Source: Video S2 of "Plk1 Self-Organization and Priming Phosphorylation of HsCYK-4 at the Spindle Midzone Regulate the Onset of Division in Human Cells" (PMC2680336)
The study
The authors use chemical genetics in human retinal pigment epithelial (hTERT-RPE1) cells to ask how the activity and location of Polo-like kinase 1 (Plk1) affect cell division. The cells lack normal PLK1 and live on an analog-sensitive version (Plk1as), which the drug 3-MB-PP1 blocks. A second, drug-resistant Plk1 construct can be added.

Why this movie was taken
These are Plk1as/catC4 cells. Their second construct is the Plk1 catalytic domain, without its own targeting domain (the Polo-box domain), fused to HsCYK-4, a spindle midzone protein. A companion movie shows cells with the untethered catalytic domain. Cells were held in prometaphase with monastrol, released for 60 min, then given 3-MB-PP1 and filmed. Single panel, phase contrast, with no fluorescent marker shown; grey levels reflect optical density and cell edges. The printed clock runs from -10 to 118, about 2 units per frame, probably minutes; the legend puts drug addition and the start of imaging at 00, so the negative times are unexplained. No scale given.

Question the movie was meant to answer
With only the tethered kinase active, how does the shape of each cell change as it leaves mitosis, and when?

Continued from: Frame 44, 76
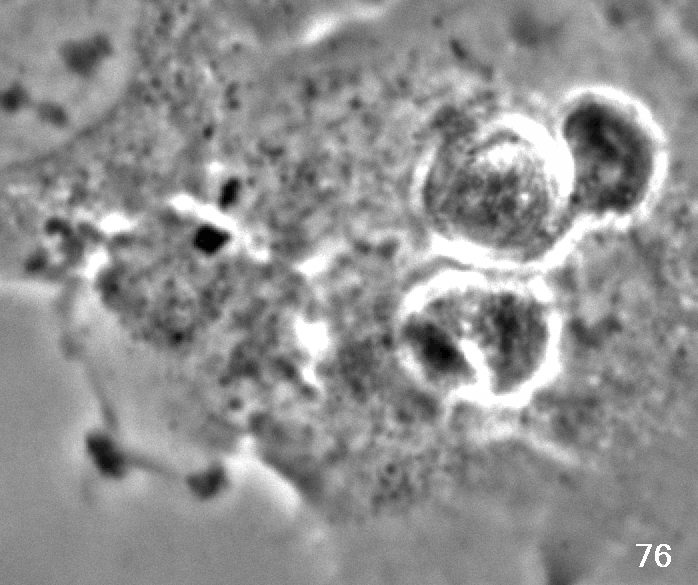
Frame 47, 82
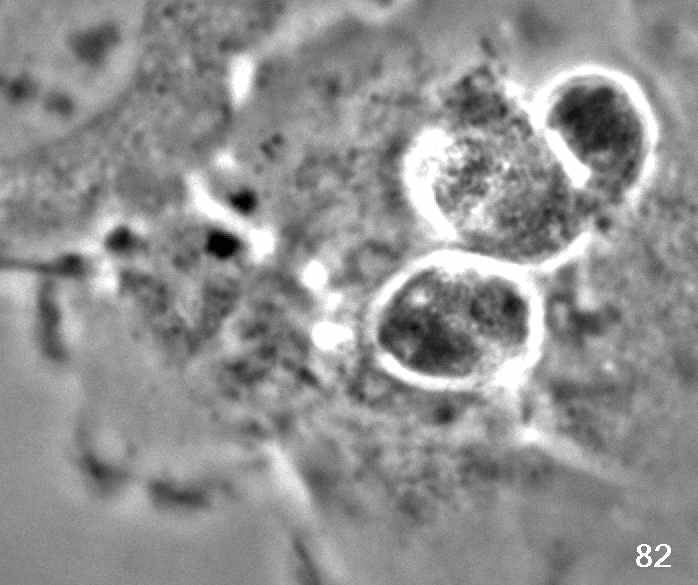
The lowest cell is left with one rounded body that is too small to be the whole cell, so its furrow has at most partly regressed. The cleft beside the dense neck mass loses its opening to the outside by 78, is a faint internal line at 80 and is gone by 82, leaving one smooth oval around two dense masses. That oval covers about three-quarters of the cell's area before furrowing, more than the round lobe alone at 72 but short of an undivided cell of similar roundness. The left cell's rounded daughter covered a little over half of its mother. Some of the flattened lobe has therefore probably stayed outside as a spread sheet, while the part near the neck flowed back or was overlapped by the round sister. If it flowed back, CYK-4-tethered kinase may start contraction without fully securing the late ring to the midzone and membrane, a step that in other cells needs anillin and centralspindlin.

The right cell's furrow persists but stays one-sided. A bright cleft from the upper flank still parts the lobes at 82, but it ends short of the opposite flank, where dark cytoplasm continues between them. The inner lobe broadens and loses part of its bright rim, probably starting to respread, while its sister stays tall and round. That open side makes this division vulnerable too.

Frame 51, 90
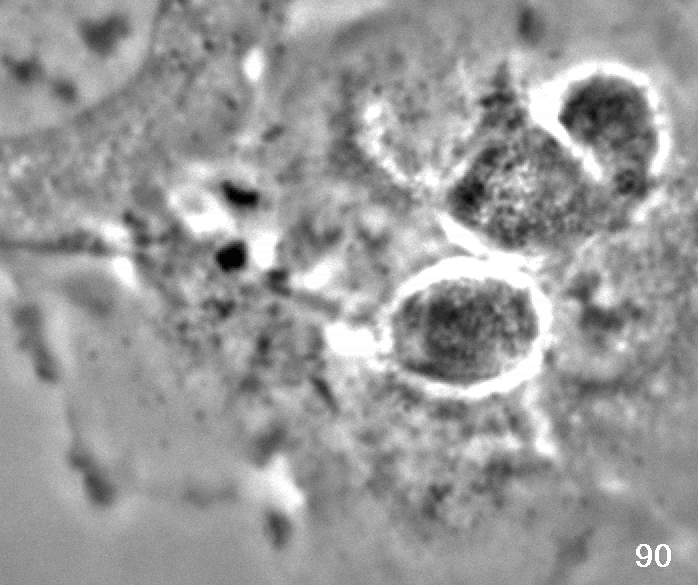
The right cell is leaving mitosis with its cleavage unfinished. Its inner lobe respreads: the tall rim on its far side thins from 84 to 86, moves outward by 88, and by 90 a thin sheet with a ruffled edge extends beyond a flatter, angular, granular body. Falling Cdk1 activity with renewed adhesion and Rac-driven actin assembly would do this. The outer lobe stays rounder, although its lower rim also weakens. The cleft persists without clearly advancing, and cytoplasm still joins the lobes on the open flank, so the ring has probably stalled or left a broad bridge.

The lowest cell's rounded body shows no returning furrow. Its two dense masses lose the pale gap by 86 and become one mottled central mass inside a smooth oval. The oval keeps only about two-thirds of the area the undivided cell had while rounded, so a daughter that flattened earlier is probably still outside it, merged in appearance with the granular sheet beneath. Separate nuclei are not resolved, and partial rejoining of the halves remains possible. This body remains rounded while the right cell's inner lobe spreads.

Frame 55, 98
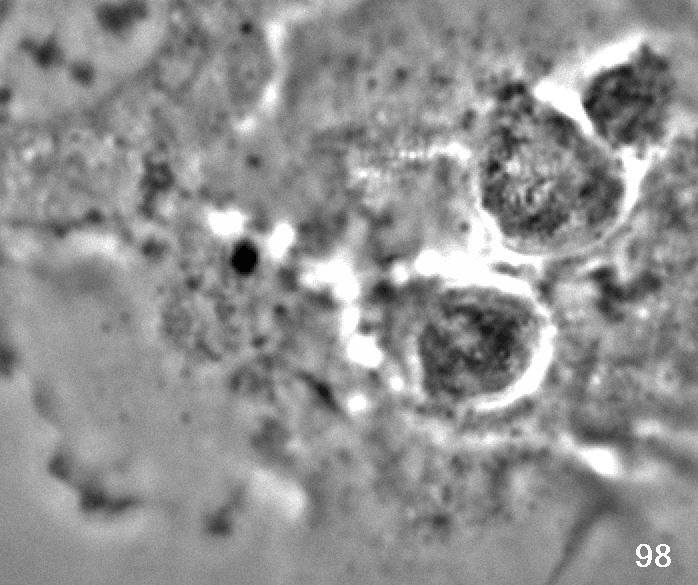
The right cell's two halves now pinch apart from both flanks, so the broad open bridge I described at 90 was not a stalled endpoint. The original cleft reaches further between the lobes by 94, and a pale gap opens on the previously joined flank, widening by 96 to 98 and leaving only a narrow junction. Late ring contraction sustained by CYK-4-tethered kinase could do this. The daughters could also be pulling apart as they adhere again: the outer one loses much of its bright rim and turns angular and granular, while the inner one spreads a thin margin beneath its body. A bridge may remain, so this is not proof of abscission.

The lowest cell's rounded body finally begins to flatten, later than its neighbour. Its rim weakens from 94 on the lower side and the side away from its bright free edge, where greyer material extends beyond the dense body by 98. No furrow returns. Grey granular material already lay beneath this body before it began to flatten, so it could be the sister that spread earlier as well as this body's own new margin; phase contrast does not separate them.

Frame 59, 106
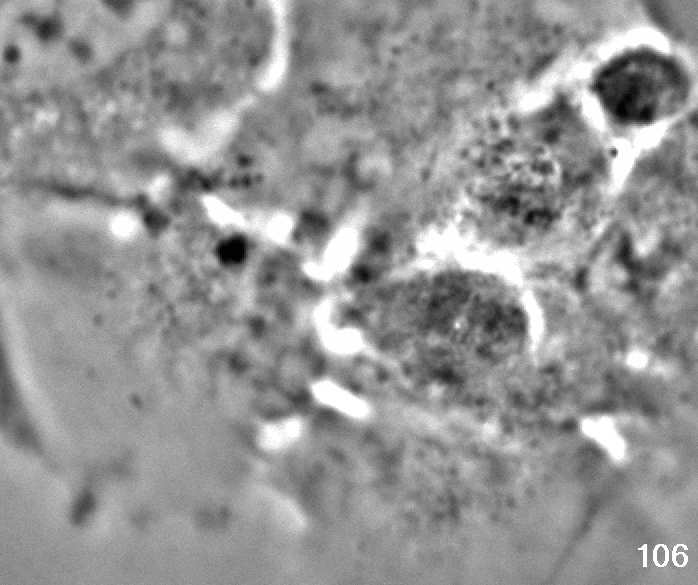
The right cell's daughters now behave independently, which strengthens the case for lasting separation. The inner one respreads: a pale, organelle-poor margin widens around its granular body from 100 to 104, and by 106 its curved lower rim is gone, leaving granules clustered over a flat sheet, as renewed adhesion and actin-driven spreading would produce. The outer one does the opposite, tightening from an angular body at 98 into a smaller, dense, bright-rimmed sphere by 106, so its loss of rim at 98 was not lasting respreading. Renewed cortical contraction or poor adhesion could cause this, and early cell damage is possible. Bright gaps still flank their junction, although a thin bridge could be hidden there.

The lowest cell's rounded body continues its late flattening. Its lower rim fades after 102 and by 106 it is a low, elongated oval, rimmed mainly along its upper and right-cell-facing free edges, with flat granular material continuing beneath it. No boundary is visible between the two. That could mean one spread cell or two overlapping sisters, and nuclei cannot be counted.

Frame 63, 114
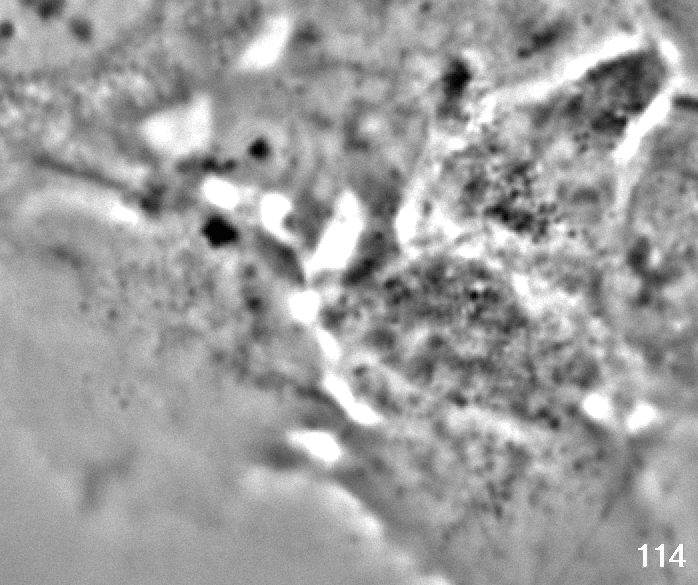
Both late-dividing cells now complete their flattening, as expected once Cdk1 activity has fallen and adhesion returns. The right cell's outer daughter stays a tight sphere until 110, then opens within about 4 units: its inward-facing rim breaks up at 112, and by 114 it is a flatter, angular body. The rounding at 106 was therefore transient contraction, and the early damage I suggested is less likely. As it spreads, the bright border with its sister disappears and grey cytoplasm seems continuous between them. Overlap of thin margins is likely, as the left cell's daughters hid their boundary at 48, but a surviving bridge could also let them rejoin, so their separation is not secured.

The lowest cell loses its upper rim between 110 and 114, and its granules disperse across one broad granular area that takes in the flat material beneath. No cleft reappears, but the rounded body was too small to be the whole cell, so this area may contain two spread sisters as well as one rejoined cell. Nuclei are unresolved, so binucleation remains a guess. CYK-4-tethered kinase probably supports furrowing here; stable division is less consistent.

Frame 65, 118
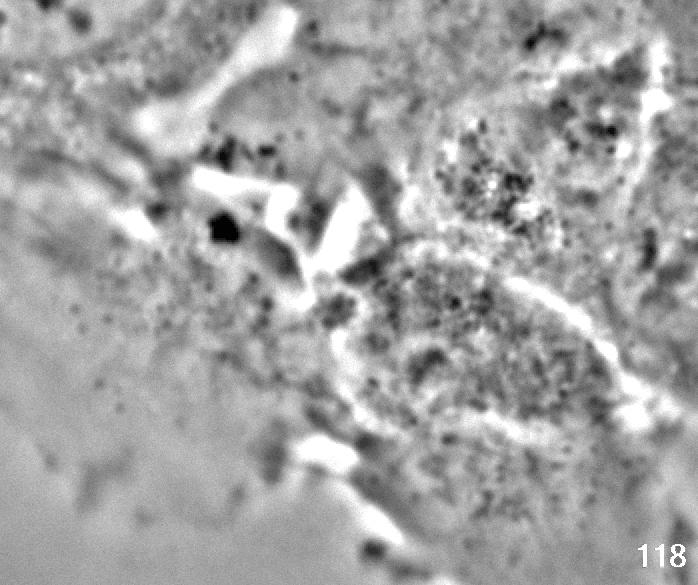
The right cell's outer daughter finishes flattening, as restored adhesion lets it spread. Its upper rim breaks up by 116, and by 118 its dense body has opened into scattered granules beside its sister's cluster. The two clusters stay apart, but no boundary crosses the pale cytoplasm between them. Overlapping margins, a surviving bridge or late rejoining would all look like this, so separation remains unresolved. A short dark bar in that pale zone persists and could be a nucleolus in a re-forming nucleus.

The lowest cell stays one broad granular body with no cleft. Its border facing the right cell sharpens into a continuous bright line by 118, probably as the two margins contract or retract from each other. A dark spot in a paler central patch might be a nucleolus, but nuclei cannot be counted.

Near the left cell's angular daughter, separate gaps merge into one strip by 118, again suggesting margin retraction. The movie thus ends with furrowing under CYK-4-tethered kinase well supported, but completed division unproven.

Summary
At anaphase, Plk1 on the spindle midzone normally phosphorylates CYK-4, which recruits Ect2 to activate RhoA and contract an actomyosin ring (PMC2680334). Here 3-MB-PP1 should silence Plk1as, leaving only the kinase tethered to CYK-4. Four rounded cells aligned their chromosomes to varying degrees and left mitosis at different times. The uppermost separated its sisters around 00 and notched by 10–12, but its furrow disappeared by 19–21, probably through regression. The left cell entered anaphase at about 14, furrowed from 21, was nearly cleaved by 27, then flattened into probably separate daughters. The lowest and right cells stayed round for about an hour, their plates turning or tilting without convincing anaphase. The lowest drew in a waist at 62–64 and almost closed it by 72. One lobe then faded into flat material, while the rounded remainder lost its internal cleft by 82 and flattened after 94. The right cell notched at 68, cleaved unevenly from 72, and pinched from both flanks by 98. Both its halves had flattened by 118, their separation unresolved.

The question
Each cell changes from a sphere to an elongated or waisted form, then flattens. Furrows appear at about 10–12 (uppermost), 21–27 (left), 62–72 (lowest) and 68–76 (right). The three later ones start well after drug addition. In the companion movie, one cell with the untethered kinase separates its sisters at about 13, lengthens a little, and becomes a broad oval that flattens by about 65 without drawing in a waist. CYK-4-tethered kinase therefore probably suffices to start contraction without the Polo-box domain. Whether it suffices to finish is less clear: one furrow probably regressed early, another left an ambiguous outcome, and no abscission is demonstrated. The movie answers partly: shape and timing are fairly clear, but cause rests on a few cells, with no RhoA reporter or check of residual Plk1as activity.

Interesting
First, two touching cells stayed round for about an hour, then furrowed within a few minutes of each other (62–68). Cells in the companion movie also stay round for nearly an hour after drug, so the delay need not come from the tether. Plk1as inhibition may weaken kinetochore attachments and prolong checkpoint signalling, although acute Plk1 inhibition did not block anaphase in HeLa cells already at metaphase (PMC6240335). The delay is clear; the cause is a guess. Imaging histone and Mad2 reporters, with and without Mps1 inhibition, would test it.

Second, the lowest cell's furrow was almost closed at 72, yet by 82 a single smooth oval remained, covering roughly two-thirds to three-quarters of the area the cell had before furrowing. That is too small for the whole cell at similar roundness and larger than the rounded lobe alone. One daughter probably spread flat, while material near the neck flowed back into the round one or was overlapped by it. Partial regression and overlap are both possible. Membrane, anillin and DNA markers, followed by counting nuclei, would separate these.

Third, the right cell's sisters respread out of step: the inner flattened while the outer tightened into a sphere at 106, opening only by 114. Uneven adhesion or RhoA activity could explain this. The shape change is clear, its cause unknown; paired RhoA and adhesion reporters across many sister pairs would test it.

